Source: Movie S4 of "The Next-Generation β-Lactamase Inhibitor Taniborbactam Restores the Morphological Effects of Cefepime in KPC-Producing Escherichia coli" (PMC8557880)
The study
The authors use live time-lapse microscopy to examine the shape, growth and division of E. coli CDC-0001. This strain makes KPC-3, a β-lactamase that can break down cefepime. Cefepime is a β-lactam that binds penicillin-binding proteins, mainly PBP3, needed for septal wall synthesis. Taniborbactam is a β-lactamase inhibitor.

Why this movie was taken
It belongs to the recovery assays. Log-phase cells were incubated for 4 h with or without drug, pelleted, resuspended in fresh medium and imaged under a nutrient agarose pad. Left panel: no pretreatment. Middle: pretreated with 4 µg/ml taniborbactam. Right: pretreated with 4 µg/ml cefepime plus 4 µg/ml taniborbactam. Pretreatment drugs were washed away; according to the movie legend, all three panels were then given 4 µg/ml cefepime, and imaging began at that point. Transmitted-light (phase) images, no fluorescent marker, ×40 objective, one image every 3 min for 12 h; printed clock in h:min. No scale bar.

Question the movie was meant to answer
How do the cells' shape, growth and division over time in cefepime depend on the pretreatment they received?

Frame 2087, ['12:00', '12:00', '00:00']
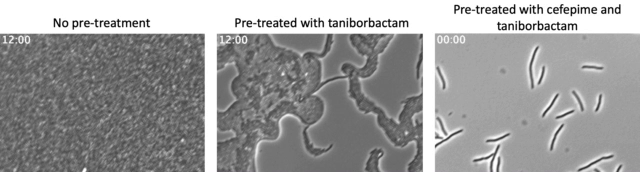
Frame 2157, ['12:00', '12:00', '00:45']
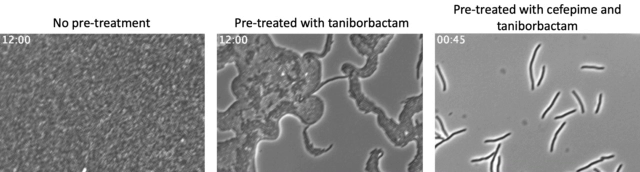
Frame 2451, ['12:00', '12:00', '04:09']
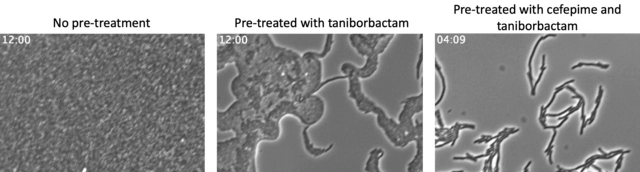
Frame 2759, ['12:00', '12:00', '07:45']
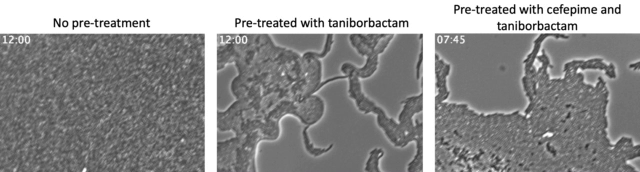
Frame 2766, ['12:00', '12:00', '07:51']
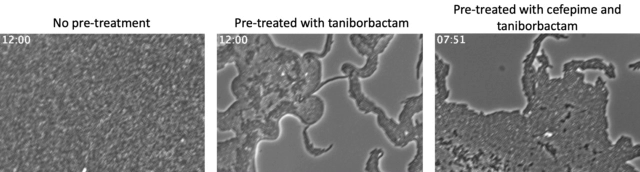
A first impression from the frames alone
One end of a filament divides while the rest stays smooth for more than an hour. Seen: at 03:45-04:09 the longest central filament breaks near its lower end, while its upper span is still smooth at 04:48. The strand beneath the ring also keeps a thin, straight, undivided-looking segment at 05:48-06:51 next to short-celled relatives. Established: before a septum closes, a filament shares one cytoplasm and largely one periplasm, so KPC-3 protection and cefepime level should be similar along it. Inference: recovery may be limited locally, by where FtsZ rings, segregated nucleoids or unacylated PBP3 are available. Compartments may also diverge once the first septum seals them. Release of KPC-3 alone does not explain an end-to-end difference.

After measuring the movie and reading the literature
Recovering bacterial filaments usually divide near ends first
After antibiotic-stretched bacteria start dividing again, most of the filaments we could follow cut near both ends within half an hour while the middle looked smooth for longer; one of eight clearly began at one end only, and the movie cannot show whether its smooth part was truly undivided.

Cefepime blocks division, so these bacteria grow into filaments that must later be cut back into rods. The first reader saw one end of a filament divide while the rest stayed smooth, and suggested a local limit on recovery.

The deciding tests, a membrane dye for closed septa and markers for FtsZ, DNA or active PBP3, cannot be run on this movie. The cause is therefore untested, and 'smooth' cannot be equated with 'undivided'.

What is seen is mixed. The named filament breaks near its lower end from about 03:04 and its interior stays one file wide to about 05:30. But its upper end has left the picture by 02:45, and thickening enters from that side at about 04:40. It cannot show a one-ended division. The second example, the strand, first breaks near its middle at about 03:20; its long-lived thin neck lies in a daughter of that break.

I then scored eight other filaments. Four break near both ends within about half an hour. One, the short neighbour of the named filament, breaks only near its upper end at 03:53 and keeps a single-file lower limb past 05:15; it is a real case for the reader, although its lower tip was covered for part of that time. One shows a shorter one-end lead, one breaks at several sites, and one is the midcell-first strand. My earlier count of four out of four had left these out.

Thin spans are also a weak guide. In the horizontal filament, thick zones spread from each break both toward the pole and toward the middle. I infer cells sliding past each other, measured in that one filament. In-line gaps show that septa can form before cells splay; tight ones would be missed.

The source paper already reports that division resumes after about 3.5 h and that 89% of first divisions are polar. It does not report delays between ends, and its figures that I opened do not show this panel. Uropathogenic E. coli filaments also divide mostly near their ends, and filaments under ciprofloxacin or cephalexin bud at their tips.

No other movie contains a washout, so there is no replicate. I put about 70% on ordinary end-first division with variable delay. What remains new is one filament in eight whose ends differ by more than an hour, in one field, with no marker.

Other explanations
1) Closed, aligned septa already lie in the smooth spans (~50% for at least some; compatible with the best explanation). The needed test, a membrane dye, cannot be run here. For: an in-line gap appears in the ring-bottom filament at ~04:14 before its parts splay, and in the left filament at ~3 h (+0.24 contrast). Against: A's upper interior (rows 41-64) has no peak above 0.09 between 2.2 and 5.0 h; that excludes an open gap, not a tight septum. 2) Local limits on FtsZ rings, nucleoids or unacylated PBP3 make one end lag (~20%). For: the neighbour, 1 of 8. Against: 4 of 8 show no lag over ~30 min; no marker. Ring placement could also underlie the ordinary pattern, so this is not cleanly separate. 3) Compartments diverge in KPC-3 or cefepime once the first septum seals (~5%). Compatible with the neighbour; nothing measured. 4) A dead or non-growing span (~5%). For: the strand's neck stays thin for ~3 h. Against: no loss of contrast seen; its ends are hidden, so growth was not measured.

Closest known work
PMC8557880 (source, opened): polar first division in this same recovery; nearest result. PMC9233674 (passages read): UPEC filaments divide mostly near the ends (~75% of first divisions away from midcell with FtsZ-mCitrine), DamX rings favour about 1/4, 1/2 and 3/4, several septal sites active at once; different strain, trigger and markers. PMC9839882 (passages read): filaments bud mostly at the tips under sub-inhibitory ciprofloxacin or cephalexin; drug still present. PMC6133276 (passages read): FtsZ knockdown and restored division; no end-first count in those passages. Left as new: only the within-filament delay, with one >1 h case of 8, unreplicated. Wehrens 2018, cited by PMC9233674, not opened.

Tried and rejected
My first version claimed both-ends-first in 4 of 4; that sample left out the neighbour, ring-bottom, ring-right and strand filaments, so it is replaced by 4 of 8. Width as a count of divisions: rejected, since thick zones spread both ways from a break. Centreline brightness as a septum test: sees open gaps only. Horizontal-filament growth rate: fits vary from 3.4 to 8.0 h doubling and segmentation fails at 6.24 h; unused. Left filament: its upper end is outside the panel and its lower tip reaches the panel edge, so it was not counted. Late neighbour widths (after ~5.8 h) mix with A's cluster and were not used. Eight literature searches in all; the later ones gave no closer paper.

